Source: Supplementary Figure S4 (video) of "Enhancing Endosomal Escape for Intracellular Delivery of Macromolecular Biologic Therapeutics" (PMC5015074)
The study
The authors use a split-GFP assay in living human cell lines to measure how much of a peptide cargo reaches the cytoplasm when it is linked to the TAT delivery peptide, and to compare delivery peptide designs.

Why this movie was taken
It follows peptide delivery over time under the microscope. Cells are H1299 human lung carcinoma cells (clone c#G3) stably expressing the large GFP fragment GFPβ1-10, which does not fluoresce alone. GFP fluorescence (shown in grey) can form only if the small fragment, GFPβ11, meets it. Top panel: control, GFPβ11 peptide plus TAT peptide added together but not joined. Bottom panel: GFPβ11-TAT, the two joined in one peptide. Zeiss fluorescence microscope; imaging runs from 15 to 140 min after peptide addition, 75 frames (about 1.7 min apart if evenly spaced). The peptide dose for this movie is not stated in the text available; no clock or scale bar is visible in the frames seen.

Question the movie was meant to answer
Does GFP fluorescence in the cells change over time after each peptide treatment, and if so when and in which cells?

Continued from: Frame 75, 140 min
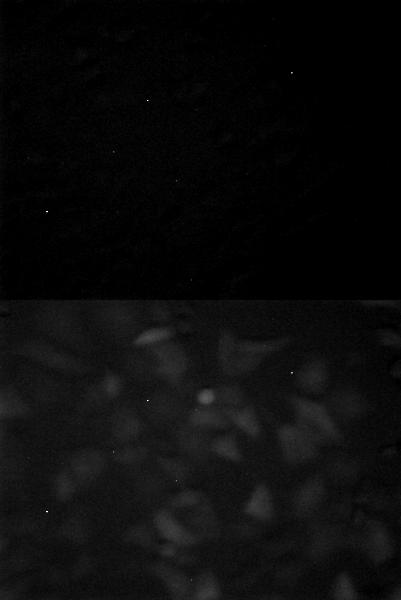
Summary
H1299 cells make GFPβ1-10, a barrel that stays dark until GFPβ11 completes it. Fluorescence therefore reports peptide that reached the protein, delayed by binding and chromophore maturation. In other work, TAT cargo enters largely by endocytosis and often remains trapped (PMC3816665).

GFPβ11-TAT cells were weakly visible at 15 min. Their background-corrected glow reached half of its rise by about 27 min and 90% by about 42 min, levelled off at 50–55 min and slipped by roughly a tenth by 140 min. It stayed diffuse, as expected of soluble GFP. Several cells contracted around 27–35 min, then many extended, turned and retracted independently, showing that motility continued. A loose round cell arrived at 50 min and spread by 71 min. One rounded cell split into two equal bodies at 74–76 min, probably by division; another broke into two unequal pieces by 113 min and did not recover.

Control cells never filled with glow. Flickering stray light probably produced their shaded outlines, which showed spread cells present at 91 min; when it fell at 93 min, no filled bodies remained.

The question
Yes, with linked GFPβ11-TAT: fluorescence rises in many cells, fastest up to about 35 min and more slowly to about 50 min, and unequally between cells. The 15 and 54 min frames show the contrast, and 79–140 min show persistence. With unlinked peptides, no cell gains detectable glow; 91 and 93 min are most informative, showing cells present but unfilled.

The movie answers this clearly for whether and where signal appears, but only partly for when. There is no pre-peptide frame, signal lags escape, and stray light, bleaching and shape changes obscure later kinetics. The darkest control frames, mostly late, fall partly to black and could hide a weak glow. It shows one field per treatment, without dose, and does not reveal the entry route.

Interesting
Fluorescence rises early, then levels off by about 50 min. In vitro, chromophore formation after GFP1–10 meets GFP11 took hours, with a plateau near five hours at 25 °C (PMC6342966), so the speed here is surprising. Warmer cells or a partly matured pool of GFPβ1-10 could explain it. For the levelling, escape could be mostly early, peptide could be degraded, or GFPβ1-10 could become limiting; bleaching and spreading could instead hide continued delivery. I am fairly sure of the levelling, but not its cause. Test with bleaching controls, peptide washout or a second dose, and added synthetic GFPβ11 in permeabilised cells.

Neighbouring cells differ in brightness. Unequal escape is possible, but so are differences in GFPβ1-10 level and cell thickness, even within one clone. The variation is clear; its cause is a guess. Test by co-expressing a volume marker, labelling the peptide to measure uptake, and staining GFPβ1-10 in the same cells.

Some treated cells contract early and re-extend, one probably divides, and one later fragments. Contraction could be a transient peptide response or ordinary motility; the probable division and the newly spreading cell argue against general toxicity. Confidence is low because the control cells are too dim to compare. Test with phase contrast, untreated and TAT-only cells, a DNA marker, and a caspase or membrane-integrity dye.

